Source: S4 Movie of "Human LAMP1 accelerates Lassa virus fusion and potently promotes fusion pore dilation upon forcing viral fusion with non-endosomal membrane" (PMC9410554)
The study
The authors film single HIV-1-based pseudoviruses carrying the Lassa virus glycoprotein on living cells, and test what the intracellular receptor human LAMP1 does in virus fusion.

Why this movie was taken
It is an example from the forced fusion experiments, which aim to trigger fusion at the cell surface with acid instead of through endosomes. The cells are chicken DF-1 fibroblasts expressing LAMP1-d384, a human LAMP1 mutant found largely at the cell surface; they are not labelled. Bafilomycin A1 blocks endosome acidification. Virus was bound in the cold, then warm pH 5.0 buffer was added and kept on during imaging. Particles carry mCherry (red), a content marker that can leave through a large enough opening, and YFP-Vpr (green), which stays with the viral core for a considerable time and is dimmer at acidic pH. Overlap looks yellow. The white arrow marks the particle of interest. Single panel, maximum projection of 4 planes, every 6 s; clock in min:s, 00:00 to 08:48. Scale bar 2 µm.

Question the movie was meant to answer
Under acidic buffer, do the red and green signals of a single virus particle change, and if so how and when?

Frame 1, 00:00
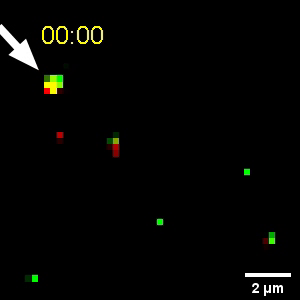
Single pseudoviruses sit on unlabelled chicken fibroblasts, each an HIV-1 core inside an envelope studded with the Lassa glycoprotein. In normal Lassa entry, the virus binds surface receptors and is carried into endosomes. Acid there favours a glycoprotein switch to LAMP1, and the GP2 subunit then merges the viral and endosomal membranes. Here the order is rearranged: LAMP1-d384 places the receptor at the cell surface, the pH 5.0 buffer supplies the acid, and bafilomycin keeps endosomes from acidifying, so fusion should have to start at the plasma membrane.

The marked particle still holds its contents, with strong mCherry and YFP-Vpr signals largely overlapping; their slight offset recurs in neighbours and is probably channel misregistration. So no opening large enough to empty the mCherry is evident yet. YFP-Vpr is bright, but one frame cannot tell whether the interior is already partly acidified. Nearby particles show both markers weakly or only one, probably uneven packaging or, for YFP-only spots, mCherry lost earlier.

Loss of mCherry with YFP-Vpr retained would indicate a large opening. YFP dimming would suggest acid reaching the interior, and its recovery under this buffer would suggest connection to the neutral cytosol.

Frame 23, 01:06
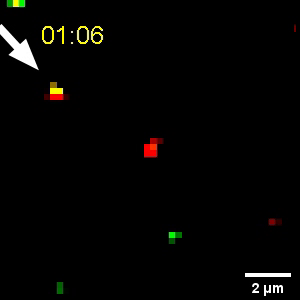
The marked virus appears to be letting protons into its interior while keeping its contents. YFP-Vpr is highest at 00:00, fluctuates at a lower level until 00:54, then shrinks to roughly a third of its starting amount by 01:06, whereas mCherry, which is much less acid-sensitive, stays strong. That argues against mCherry escaping through a large opening. It also makes detachment or loss of focus unlikely, since either should weaken both markers.

Two neighbours support this reading. One, at the lower edge of the group, loses YFP-Vpr by 00:18 and keeps mCherry. The nearer one keeps strong mCherry while its YFP-Vpr fails intermittently: absent at 00:54, back as one point at 01:00, barely visible at 01:06. Each envelope may leak protons at its own rate, perhaps helped by acid-activated glycoprotein disturbing the viral membrane, but a signal that still comes and goes cannot date the nearer virus's acidification. YFP bleaching could contribute, but a YFP-only spot stays visible, and a particle newly in view has bright YFP-Vpr.

Acidification shows that the buffer's acid has probably reached the core, not that fusion has occurred. No connection to the neutral cytosol is evident yet.

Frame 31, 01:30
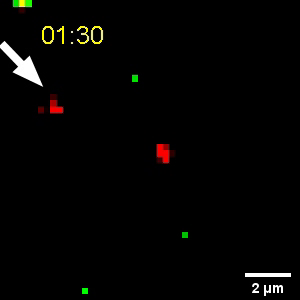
The marked virus has now probably acidified throughout its interior while its envelope still holds the contents. Its YFP-Vpr signal shrinks further by 01:12, is undetectable at 01:18 and does not return by 01:30. mCherry persists at the same particle; it dips to about half at 01:24 and partly recovers at 01:30, so that dip was not steady escape. Complete loss of YFP-Vpr strengthens the earlier acidification reading: YFP is strongly quenched well below neutral pH, and protons can enter through leaks far too small for mCherry. The nearer neighbour shows its last YFP-Vpr at 01:12 and none from 01:18, in the same step as the marked virus, with its mCherry strong.

Departure of the core is unlikely, because the freer mCherry should escape first. General bleaching is also a poor explanation, since the partly visible neighbour and several YFP-only spots remain bright. Those spots' interiors are probably nearer neutral, though their history is unknown.

A sustained connection to neutral cytosol would be expected to restore YFP-Vpr, so its absence gives no sign of a fusion pore yet. It cannot exclude hemifusion (merging of only the outer lipid layers) or a pore opening too briefly to restore pH.

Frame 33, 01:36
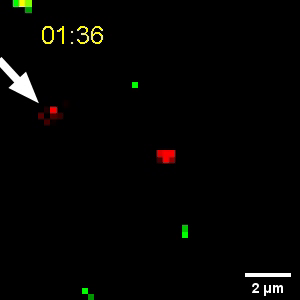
The marked virus shows another dip in mCherry, which does not yet establish that its contents are leaving. Its mCherry falls within 6 s to one bright point with faint surrounding signal, about as weak as at 01:24, a dip that partly reversed. The acidified neighbour keeps strong mCherry, so bleaching or a general loss of focus is unlikely. Local movement out of focus or flicker is the simpler reading.

If the drop continues, the envelope has probably opened widely enough to pass a protein of about 27 kDa, far wider than the proton leak inferred so far. That opening could be an enlarging fusion pore into the cell or a rupture into the buffer. YFP-Vpr, still undetectable here, should help separate them: recovery would favour contact with near-neutral cytosol, whereas persistent quenching would fit rupture, or a pore whose surroundings stay acidic. Fusion is therefore not yet shown.

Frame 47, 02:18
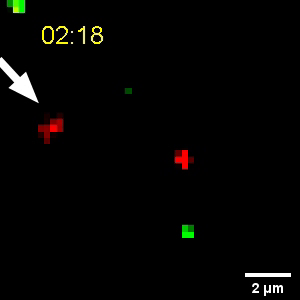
The marked virus still holds mCherry inside an acidified envelope, so the drop at 01:36 was not the start of release. Its mCherry recovers by 01:42 and is strong at 01:48. Escaped protein would disperse and could not refill the particle, so the dip was probably flicker or brief movement out of focus. A deeper dip follows, to the lowest level so far at 02:06, but the signal climbs again at 02:12 and 02:18. The acidified neighbour barely changes at 02:06, so that dip too is local to the marked virus, and its reversal argues against a wide opening.

YFP-Vpr remains undetectable about a minute after it vanished. The core therefore probably stays acidic, with no sign of a lasting connection to neutral cytosol. The acidified neighbour shows YFP at its edge only at 02:00, more likely flicker or a passing particle than lasting pH recovery.

The two viruses shift by roughly half a micrometre or more in different directions, suggesting local movement with the cell surface rather than stage drift.

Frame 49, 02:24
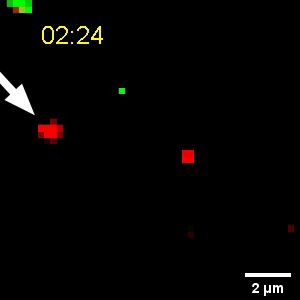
The marked virus still keeps its mCherry inside an acidified envelope. Its mCherry, weak and patchy at 02:18, is strong and compact again at 02:24. Escaped protein could not refill the particle, so the weakening from 02:00 to 02:18 was mostly flicker or shifting focus rather than a substantial leak. The virus has therefore probably opened no pore wide enough for a protein of this size. YFP-Vpr remains undetectable, so there is still no sign of lasting contact between the core and neutral cytosol. The acidified neighbour likewise keeps its mCherry, and hemifusion remains possible but invisible with these content markers.

A YFP-only particle below that neighbour, bright at 02:18, nearly vanishes within this 6 s step. Late acidification of its interior, detachment or movement out of focus could each explain that, and with no clear mCherry to compare, one frame cannot separate them. General bleaching is unlikely, since another small YFP spot brightens at the same moment.

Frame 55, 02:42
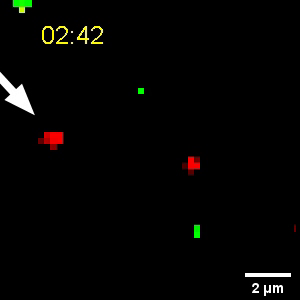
The marked virus remains acidified but closed to large molecules, with no sign of fusion. It keeps a strong mCherry core from 02:24 to 02:42, and its slightly smaller outline is within the earlier flicker. YFP-Vpr has now been undetectable for nearly a minute and a half. If a pore had joined the interior to neutral cytosol and stayed open, YFP-Vpr should have recovered. Protons therefore probably still enter from the buffer through a leak too narrow for mCherry. The acidified neighbour also keeps its mCherry.

The particle below that neighbour, which nearly vanished at 02:24, is bright in YFP-Vpr at 02:30, dim at 02:36 and bright again at 02:42. That makes the detachment or lasting acidification I offered for its loss unlikely; flicker or shifting focus fits better. Its faint mCherry at the dim moments means "YFP-only" was too strict. The marked virus and its neighbour shift together by about a third of a micrometre, probably through cell movement or stage drift.

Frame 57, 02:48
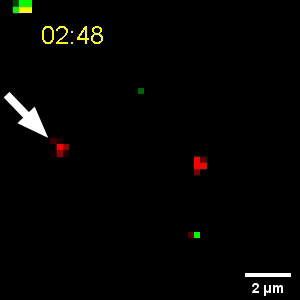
The marked virus shows a sharp drop in mCherry, but its envelope cannot yet be said to have opened. Within 6 s its compact, strong signal shrinks to one bright point with faint surroundings, while the acidified neighbour stays about as bright, so general bleaching or focus loss is unlikely. The same pattern at 01:36 and 02:00 to 02:18 reversed, and this drop is no deeper. The virus also moves about half a micrometre, roughly twice as far as its neighbour and in a different direction, while the small YFP-Vpr spots barely move. This suggests local movement with the cell surface, which could have carried it partly out of focus.

YFP-Vpr remains undetectable, giving no sign that a pore has linked the core to neutral cytosol. Only a sustained mCherry loss would indicate a wide opening, whether an enlarging fusion pore or a rupture. One YFP-only spot dims too, within the flicker seen before.

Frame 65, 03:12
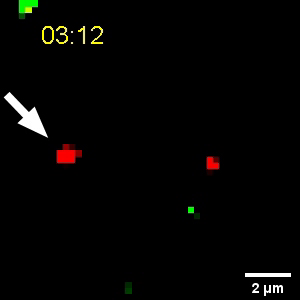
The marked virus still holds its mCherry, so the drop at 02:48 was not release through a wide opening. Its signal is patchy at 02:54, strengthens by 03:06 and is strong and compact at 03:12, a recovery that escaped protein could not produce.

YFP-Vpr briefly reappears over the marked virus at 03:00, in a small spot overlapping mCherry, and is gone by 03:06. The core may have been less acidic for a moment, for example if a small pore to the cytosol flickered open and closed, but one frame cannot show that. Noise or a passing particle is at least as likely, since the acidified neighbour shows a weaker trace of YFP at 02:54. The core therefore probably remains acidic overall, with no lasting connection to neutral cytosol.

The YFP-bright particle below the neighbour wanders about a micrometre, with reversals, while the marked virus and neighbour shift roughly half that. Such unequal motion suggests local movement on or in the cell rather than stage drift.

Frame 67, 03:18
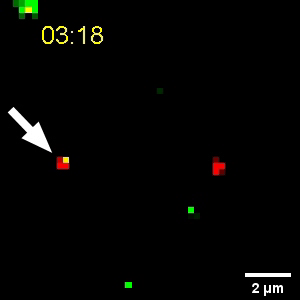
The marked virus may now be connecting its acidified interior to the cell through a small fusion pore. YFP-Vpr reappears at 03:18 as one bright point within the mCherry signal, the second return in 18 s and this time strong. The core itself has probably become less acidic there. Rupture into pH 5.0 buffer could not cause that, whereas near-neutral cytosol reaching the core through a pore could.

mCherry persists, its smaller area within earlier flicker, so any pore is probably still too narrow to release much of it. The acidified neighbour regains no YFP-Vpr, which argues against a general pH change.

One frame is not proof: another YFP-only spot brightens in the same step and a faint one appears elsewhere, so flicker or a passing particle remains possible. Still, the repeat makes the 03:00 signal less likely to have been noise than I suggested. Sustained YFP-Vpr would support a lasting pore; disappearance would fit a flickering pore or chance overlap.

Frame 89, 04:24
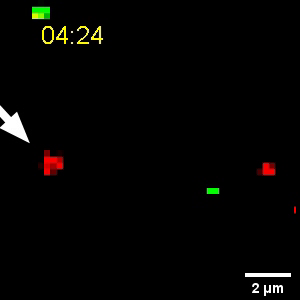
The marked virus still seems to have an acidified interior and a closed envelope, with no lasting link to the cytosol. The YFP-Vpr that reappeared at 03:18 persists at 03:24 and is gone by 03:30. It returns as one point at the edge of the mCherry at 04:00, is weaker within it at 04:06, and is absent at 04:12 and 04:24. Each return therefore spans two successive frames, which makes single-frame noise less likely, yet neither marks a stable pore. A small pore that flickers could briefly make the core less acidic; a passing or overlapping particle would look the same.

mCherry fades to a weak patch by 03:54, then is strong at 04:00 and broad at 04:24, so that fading was not release through a wide opening.

The marked virus jumps about 1.4 µm in the single step from 03:54 to 04:00, while the acidified neighbour moves steadily the other way, about 2 µm overall. Such divergence rules out stage drift alone and suggests local membrane movement or intracellular transport. Uptake is possible but cannot be seen here; a new vesicle would enclose some of the acidic buffer.

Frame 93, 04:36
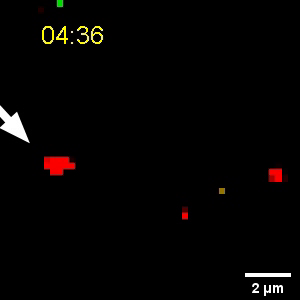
The marked virus still keeps its mCherry inside an acidified envelope, with no sign of fusion. Its mCherry becomes patchier at 04:30, then at 04:36 is as strong and broad as at any recent time, so more than three minutes after YFP-Vpr first vanished it has not opened widely enough to empty. The elongated shape at 04:36 probably reflects movement while the focal planes were being collected, rather than a change in the virus.

YFP-Vpr stays undetectable in all three frames, so the brief returns that began at 03:18 and 04:00 lead to no lasting pH recovery. The acidified neighbour behaves the same way, keeping mCherry without YFP. Acid has therefore probably reached both cores without a stable pore to the cytosol; hemifusion remains possible.

The small YFP-bright particle between them dims to a faint spot with both markers, within its earlier flicker, so late acidification is not established.

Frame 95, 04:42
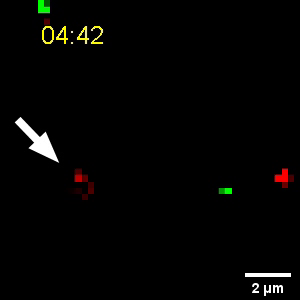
The marked virus loses most of its visible mCherry within 6 s, but this cannot yet be read as release through a fusion pore. Its strong, broad signal becomes a dim, scattered patch with no bright core, a deeper drop than at 02:48 and closer to the weak patch at 03:54, which reversed. The acidified neighbour stays bright, arguing against bleaching or general focus loss.

The virus also moves about 1.3 µm, against roughly 0.4 µm for the neighbour, while the small YFP-Vpr particle barely shifts. Rapid local movement, on the cell surface or inside if it has been taken up, could have carried it out of focus or smeared its signal.

YFP-Vpr remains undetectable, so there is no sign of neutral cytosol reaching the core. If mCherry stays low, an enlarged pore or a rupture becomes likely, and YFP-Vpr recovery would favour the pore. The small particle's YFP-Vpr brightens again, making its late acidification unlikely.

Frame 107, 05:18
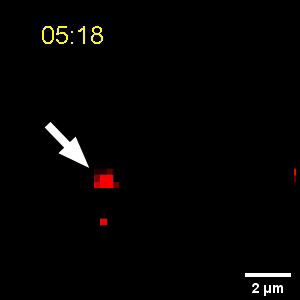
The marked virus is still acidified and closed to large molecules, so its near-loss of mCherry at 04:42 was not release through a wide pore. Its mCherry is patchy at 04:48 but strong and compact from 04:54 to 05:18, and escaped protein could not refill it. YFP-Vpr never reappears over the virus, so there is still no sign of lasting contact between its core and neutral cytosol.

At 05:18 the YFP-Vpr signals of three separate particles, all visible at 05:12, vanish together. Simultaneous acidification of unrelated particles is unlikely; a brief field-wide YFP drop or focus change fits better, making this frame weak evidence about the marked core's pH.

The virus barely shifts from 05:00 to 05:12, then jumps about 1.2 µm, while a faint mCherry spot below it moves only about 0.3 µm, again suggesting local movement. That spot is probably another particle, since freed mCherry would disperse. The acidified neighbour is now mostly beyond the field edge, so it no longer serves as a control.

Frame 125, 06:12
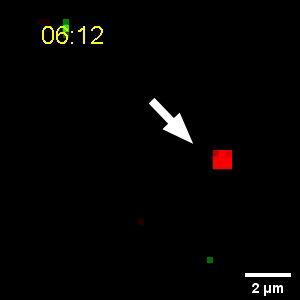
The marked virus still keeps its mCherry inside an apparently acidified envelope, but it makes a sudden long run. It creeps toward the small mCherry spot below it and is still beside that spot at 06:06; by 06:12 it lies about 5 µm away, so the whole move takes one 6 s step, at about 0.8 µm/s or more. A faint spot, probably that former companion, stays near the old site, so stage drift cannot do this. In other cells, motors carry vesicles along microtubules at such speeds, so the virus may have been taken up, though rapid sliding over the surface is also possible. No frame catches it on the way. I take it as the same virus because the arrow follows it, strong mCherry leaves the old site as similarly strong mCherry appears at the new one, and nothing was visible there at 06:06.

mCherry fades to a dim streak at 05:36, then is strong by 05:42 and compact at 06:12, so no wide pore emptied it. YFP-Vpr reappears as one point at its edge at 05:42, lies just outside at 05:54, and is gone by 06:00: a flickering pore or passing particle, but no lasting pH recovery. YFP-Vpr elsewhere returns at 05:24, supporting a brief field-wide dip at 05:18.

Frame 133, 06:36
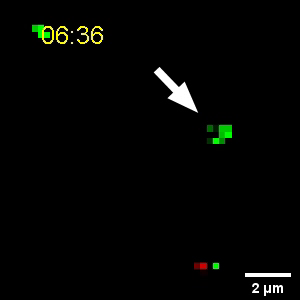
The marked virus has now very probably fused with the cell, opening a pore wide enough to empty its mCherry. Between 06:12 and 06:18 strong mCherry vanishes and bright YFP-Vpr appears at the same site. Unlike every earlier dip, mCherry stays absent through 06:36, while a faint mCherry particle nearby remains visible, so channel loss or defocus cannot explain it.

YFP-Vpr recovery means the core is no longer strongly acidified. Rupture into pH 5.0 buffer would keep it quenched, so near-neutral cytosol probably reached it through the pore. Its YFP-Vpr signal at 06:18 covers more than twice the area seen at 00:00. In other pseudoviruses a transient YFP-Vpr rise accompanies mCherry release, most likely because cytosol is less acidic than the virus interior (PMC4625717). Any small-pore stage lasted less than the 6 s sampling, and the earlier brief YFP points, much weaker, need not have been pores. Substitution by another particle would require an unlikely coincidence.

YFP-Vpr then shrinks at every step, to about a third of its peak area by 06:36, while the core moves about 1 µm after 06:24. Motion or focus may explain the patchy look, but in other work labelled Vpr is shed from fused cores over minutes or longer (PMC4625717), so early loss is possible. Fusion at the surface or inside a vesicle remains undecided.

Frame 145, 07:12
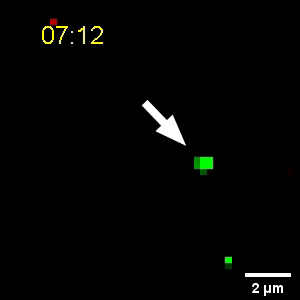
The viral core very probably remains in contact with near-neutral cytosol after fusion. mCherry has now been absent from it for almost a minute, far longer than any earlier dip, while other particles still occasionally show mCherry. This supports full release through a wide pore.

YFP-Vpr flickers, with low points at 06:48 and 07:00, but is compact and bright at 07:12. The small YFP-Vpr spots below and at the field edge also dim or vanish around those times, so a shared focus or signal change explains the dips better than re-acidification. Between dips the signal levels off at about a third of its area just after fusion. The core therefore still carries YFP-Vpr, but some may have been shed since fusion, or a brief initial brightening may simply have passed.

The core drifts about 1.5 µm in 36 s, roughly twenty times slower than the rapid run before release. It may be tethered at the fusion site or moving within crowded cytoplasm; neither that nor the fusion site can be resolved here.

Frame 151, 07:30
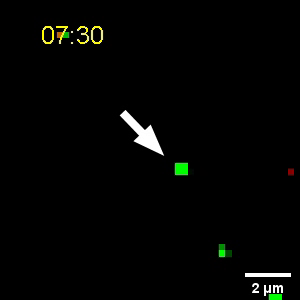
The fused virus's core very probably remains at near-neutral pH and still carries YFP-Vpr. Its YFP-Vpr drops to a dim trace at 07:24 but is strong and compact at 07:30, which argues against core loss or lasting re-acidification. The small YFP-Vpr particle below stays bright during this dip, so unlike the earlier ones it is probably local, such as brief movement out of focus.

mCherry has now been absent from the core for over a minute, although it is detectable in other particles, at 07:12 and 07:30. One of these, near the upper field edge, shows mCherry, then YFP-Vpr, then both, so a brief marker swap alone can be flicker or neighbouring particles. The fusion reading rests on how long the marked virus's change has lasted.

The core moves about 1 µm in one general direction, mostly after 07:18, while the particle below moves about half as far along a different path. Slow local transport or movement with the cell could explain this; the fusion site remains unresolved.

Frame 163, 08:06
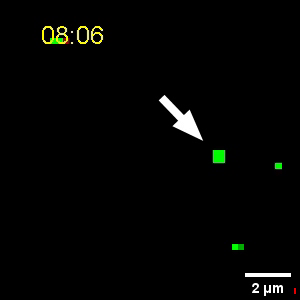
The fused virus's core still appears to sit at near-neutral pH with its YFP-Vpr, and it now moves in a short burst. YFP-Vpr shrinks to a small point at 07:36 and is patchy at 07:54, but is strong and compact at 07:42 and again at 08:06, so neither core loss nor lasting re-acidification fits. mCherry has stayed absent from the core for over 1.5 minutes, while it remains detectable in a few other particles, supporting complete release.

The core covers about 2.5 µm from 07:36 to 07:48, pauses, then turns back by about 0.6 µm. The YFP-Vpr particle below barely moves during that run, so this is not stage drift and argues against a tether at a fixed site. In other cells, motors move HIV cores along microtubules; here the core could be travelling that way or with a vesicle it fused with.

A YFP-only spot near the field edge persists from 07:42, close to where weak mCherry lay at 07:30, but that single frame cannot establish a second fusion.

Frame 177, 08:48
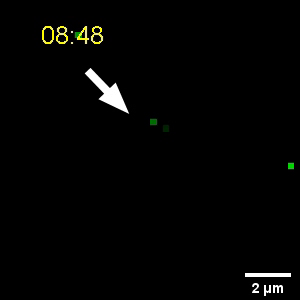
The fused virus's core stays at near-neutral pH while it makes another rapid run, and only its last YFP-Vpr signal is uncertain. From 08:06 to 08:30 it creeps by about 0.6 µm. It then lies some 3.6 µm away by 08:42, most of that in the last 6 s at about 0.5 µm/s, with YFP-Vpr still clear. Motor-driven transport of the core, or of a membrane it remains attached to, could explain this alternation; a fixed tether could not.

YFP-Vpr drops to a dim trace at 08:48, fainter than the dips at 07:00 and 07:24, which reversed. Flicker or defocus is still likely, but between dips the signal has also been slightly smaller since 08:18, which could fit slow Vpr shedding. With no later frame, Vpr loss or re-acidification cannot be excluded.

mCherry has now been absent from the core for 2.5 minutes. Weak mCherry reappears beside both small YFP spots near the field edges, weakening the case for a second fusion.

The sequence is thus acidification complete by 01:18, five minutes closed, then mCherry release with YFP-Vpr recovery by 06:18, consistent with acid-triggered fusion whose site remains unresolved.

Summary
A virus carrying the Lassa glycoprotein normally fuses in acidic, LAMP1-containing endosomes. Here LAMP1-d384, found largely at the cell surface, and pH 5.0 buffer aim to move fusion there. At 00:00 the marked virus carries mCherry and YFP-Vpr. YFP-Vpr dims by 01:06 and is undetectable at 01:18 while mCherry persists, so protons have probably reached the core through leaks too small for protein. For five minutes mCherry fades and recovers repeatedly (deepest near 02:06, 03:54 and 05:36), which rules out complete release. Brief YFP returns of one or two frames (03:00, 03:18 to 03:24, 04:00 to 04:06, 05:42) bring no lasting pH recovery. The virus shifts about 5 µm in the single step from 06:06 to 06:12. Between 06:12 and 06:18 mCherry vanishes and YFP-Vpr returns, larger than at the start, very probably because a fusion pore widened and joined the core to near-neutral cytosol. YFP-Vpr falls to about a third of that peak by 06:36. The core then keeps flickering YFP-Vpr without mCherry, alternating slow drift with runs of a few micrometres, until YFP-Vpr becomes dim at 08:48.

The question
Yes, both signals change, in two steps. First, YFP-Vpr dims and disappears by 01:18 while mCherry stays (compare 00:00, 01:06, 01:18 and 02:24). Second, mCherry is lost and YFP-Vpr recovers within one 6 s step (06:12 to 06:18), and mCherry stays absent to 08:48. For one particle the movie answers clearly, provided the arrow follows the same virus across the 5 µm step, which no frame catches midway. The interpretation as acidification, then fusion with full content release, is strong but inferred. The movie answers only partly where fusion happened, because the membrane is unlabelled. It cannot show LAMP1's role without a comparison.

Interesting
1. The marked virus fuses about five minutes after its interior acidifies, and an acidified neighbour keeps mCherry until it leaves view. Acid at the core may not set the pace; LAMP1 engagement or hemifusion might. In cell-cell assays, Lassa glycoprotein fusion with the plasma membrane tends to stall at hemifusion (PMC8448326). Confidence is moderate from so few particles. Test: measure delays in many particles with and without LAMP1-d384, adding a lipid-mixing dye.

2. Three viruses lose YFP-Vpr while keeping mCherry: one by 00:18, and the marked virus and its nearer neighbour both by 01:18, the neighbour after intermittent loss. Proton permeability may vary, perhaps through glycoprotein disturbing the envelope, but three particles are weak evidence and the cause is a guess. Test: compare particles lacking glycoprotein or treated with a fusion inhibitor, using a ratiometric pH sensor.

3. A fast run, about 0.8 µm/s, precedes fusion, and the core runs again later. The virus may have been taken up, then fused from a vesicle, with motor transport before and after; surface sliding is also possible. The movement is clear if identity holds, the link to fusion weak. Test: label the plasma membrane and endosomes, block endocytosis and depolymerise microtubules.

4. YFP-Vpr is largest just after fusion and then declines. Cytosol may be less acidic than the virus interior at the start, and labelled Vpr is known to leave fused cores (PMC4625717). The decline is clear; motion, focus and bleaching could contribute. Test: add a second core label and follow cores for longer.

